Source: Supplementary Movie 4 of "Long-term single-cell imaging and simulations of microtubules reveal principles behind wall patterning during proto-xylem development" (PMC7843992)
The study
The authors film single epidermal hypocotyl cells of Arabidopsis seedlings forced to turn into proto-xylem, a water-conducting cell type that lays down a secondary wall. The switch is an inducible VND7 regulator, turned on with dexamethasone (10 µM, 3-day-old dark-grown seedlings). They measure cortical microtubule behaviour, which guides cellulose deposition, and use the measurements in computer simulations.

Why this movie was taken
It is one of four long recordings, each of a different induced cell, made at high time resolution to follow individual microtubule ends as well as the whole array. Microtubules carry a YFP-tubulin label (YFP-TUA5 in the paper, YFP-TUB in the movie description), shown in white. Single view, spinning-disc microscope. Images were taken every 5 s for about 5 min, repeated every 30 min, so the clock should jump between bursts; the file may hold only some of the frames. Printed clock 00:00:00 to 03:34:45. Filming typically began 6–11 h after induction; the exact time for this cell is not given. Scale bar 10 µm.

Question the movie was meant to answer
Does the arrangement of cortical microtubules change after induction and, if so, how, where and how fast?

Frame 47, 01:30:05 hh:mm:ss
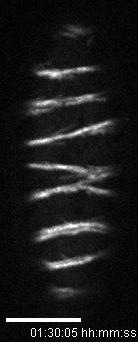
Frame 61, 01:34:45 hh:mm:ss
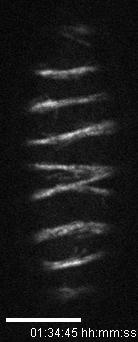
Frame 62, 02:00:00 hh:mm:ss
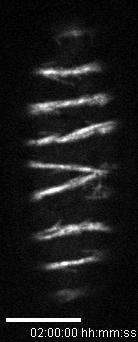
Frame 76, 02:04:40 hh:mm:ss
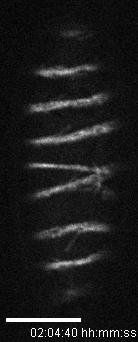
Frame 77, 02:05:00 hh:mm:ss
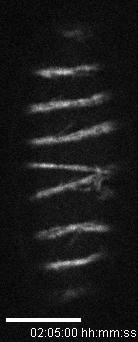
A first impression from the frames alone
The two arms and the link of the arched band gain and lose polymer in turn, as if competing. Seen: the link and one half are strong at 02:00 while the opposite arm is a tangle. The arm is rebuilt while the link loosens at 02:30. At 03:00 that arm is bright, but the other half is now thin and dim while most other bands are bright. By 03:30 both halves are thick and the link is gone. Uniform bleaching or recovery cannot produce opposite changes within one band. Inference: straight-growing microtubules leaving at the crest may choose between two tracks, with bundling reinforcing whichever is ahead. A limited local supply of polymer or nucleation sites would then make the tracks compete. This looks like slow bistable switching inside a mature band, not simple error removal.

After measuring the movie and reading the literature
A temporary bridge between wall-guiding bands dissolves
In one plant cell turning into a water pipe, a temporary bridge of microtubules joined two wall-guiding bands for over an hour and then disappeared while half of one band faded and refilled; the changes are real, but in this cell they do not show branches competing for material.

A developing protoxylem cell sorts its cortical microtubules into bands that template wall thickenings. In this cell one band is arched, and for over an hour an oblique bundle links it to the band above. The first reader proposed that the two halves of the arch and the link gain and lose polymer in turn, as if competing.

No mechanism can be tested here: the large changes fall in 25-minute breaks, individual ends and polarity at the crest are not resolved, and this is one junction in one cell.

The main appearances are real. After correcting for the movie's per-frame scaling, the link rises from 1.9% at 01:00 to 8.6% at 02:00 and falls to 0.5% at 03:30, while link-free gaps read about zero. The right arm is a tangle at 02:00 (2.6%) and rebuilt at 02:30 (6.5%). The left arm falls from 14.7% to 4.8%, then recovers to 11.9%. That fall is the largest of 80 half-band steps, and neighbouring bands in the same columns do not share it.

Taking turns is not supported in this cell. By boxes the two arms change in the same direction in 5 of 5 steps, whatever the exact box. All three parts are high at 02:30, and their sum varies 2.33-fold. Fluctuations within bursts are not negative, in a right-link test that would catch a 0.6-point trade.

Some measurements point the other way. Right arm and link oppose each other in 3 of 5 steps. In Movie 1, filmed every 30 seconds, two arms of a junction are negatively correlated (-0.30 raw, -0.48 high-passed), though adjacent boxes could produce this. In Movie 2 all four arms of a crossing persist for an hour, with moderate shifts. Competition is therefore unlikely, not excluded.

My preferred reading is ordinary turnover and gap clearing, with left arm and link partly one straight bundle at 02:00. It is only moderately supported: left arm and link move together in 2 of 5 steps, and their within-burst correlation is zero. Independent turnover remains a serious rival.

The paper shows the same states in Supplementary Fig. 6a without comment, and comparable bridges in Supplementary Figs. 4, 5 and 7. It describes band readjustment and merging. A later simulation paper states that curved bands make straight-growing microtubules leave. What is left as new is the measured sequence at a single junction. Continuous filming with a plus-end label would separate the explanations.

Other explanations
1. Independent turnover of each segment, no shared bundle (about 25%). For: left and link agree in only 2 of 5 steps; another half-band dips in boxes from 7.9 to 4.5 and returns to 10.2 without a junction. Against: the two largest joint changes coincide; that control dip is smaller by ridge trace (1.12, 0.77, 1.24); the straight bundle is visible.
2. Competition or bistable switching for polymer or nucleation sites (about 18%). For: right-link opposite in 3 of 5 steps; weak right arm while the link is strong at 01:30-02:00; negative arm correlation in Movie 1, r = -0.30/-0.48; smaller opposite shifts in the left pair of Movie 2. Against: all three parts high together at 02:30; sum varies 2.33-fold; within-burst r not negative in a test that detects a 0.6-point trade; all four arms persist in Movie 2. Bistability cannot be tested with one reversal.
3. Focus or display (about 7%). Per-frame scaling is real but handled by normalisation; a second normaliser gives the same pattern (left 0.87, 1.25, 1.14, 1.62, 0.49, 1.18). Broad focus loss is contradicted by neighbouring bands; a local tilt of the membrane at the left edge is not excluded, since the dimming is strongest there.

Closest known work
Nearest opened besides the source: PMC11811878 (passages). Simulations; states that protoxylem bands are not all straight, that curved bands increase straight-growing microtubules leaving band regions, and that nucleation competition should be local. Same: the crest-escape idea. Different: the passages read are modelling, with no followed junction.
PMC7843992 (opened): same cell; reports readjustment, merging, gap instability and bridging clusters, not this link or arm intensities.
PMC12425394 (not opened, opening only): nucleation model without the inhomogeneity problem.
PMC3578873 (not opened, opening only): MAP65 bundling limits depolymerisation in vitro.
Left as new: only the measured sequence at one junction in one cell.

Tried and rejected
- Raw intensity over time: frames are scaled.
- Burst-mean correlation: right-link r = -0.69 over five bursts, but ordinary band halves give -0.72 and -0.92, so uninformative.
- Undetrended within-burst correlations: signs scatter in arch and control bands.
- Null from other movies: largest steps mostly at cell ends or in forming bands with unstable tracing; only the main-movie null is used.
- Kymographs: no clear transfer between arms.
- Band 1 boxes in a check were misplaced; they add little to the normaliser, and a median normaliser without them gives the same pattern.
- Withdrawn from my first version: 75% for a shared bundle, and '0 of 4 movies trade', because Movie 1 had not been measured and then gave a negative correlation.

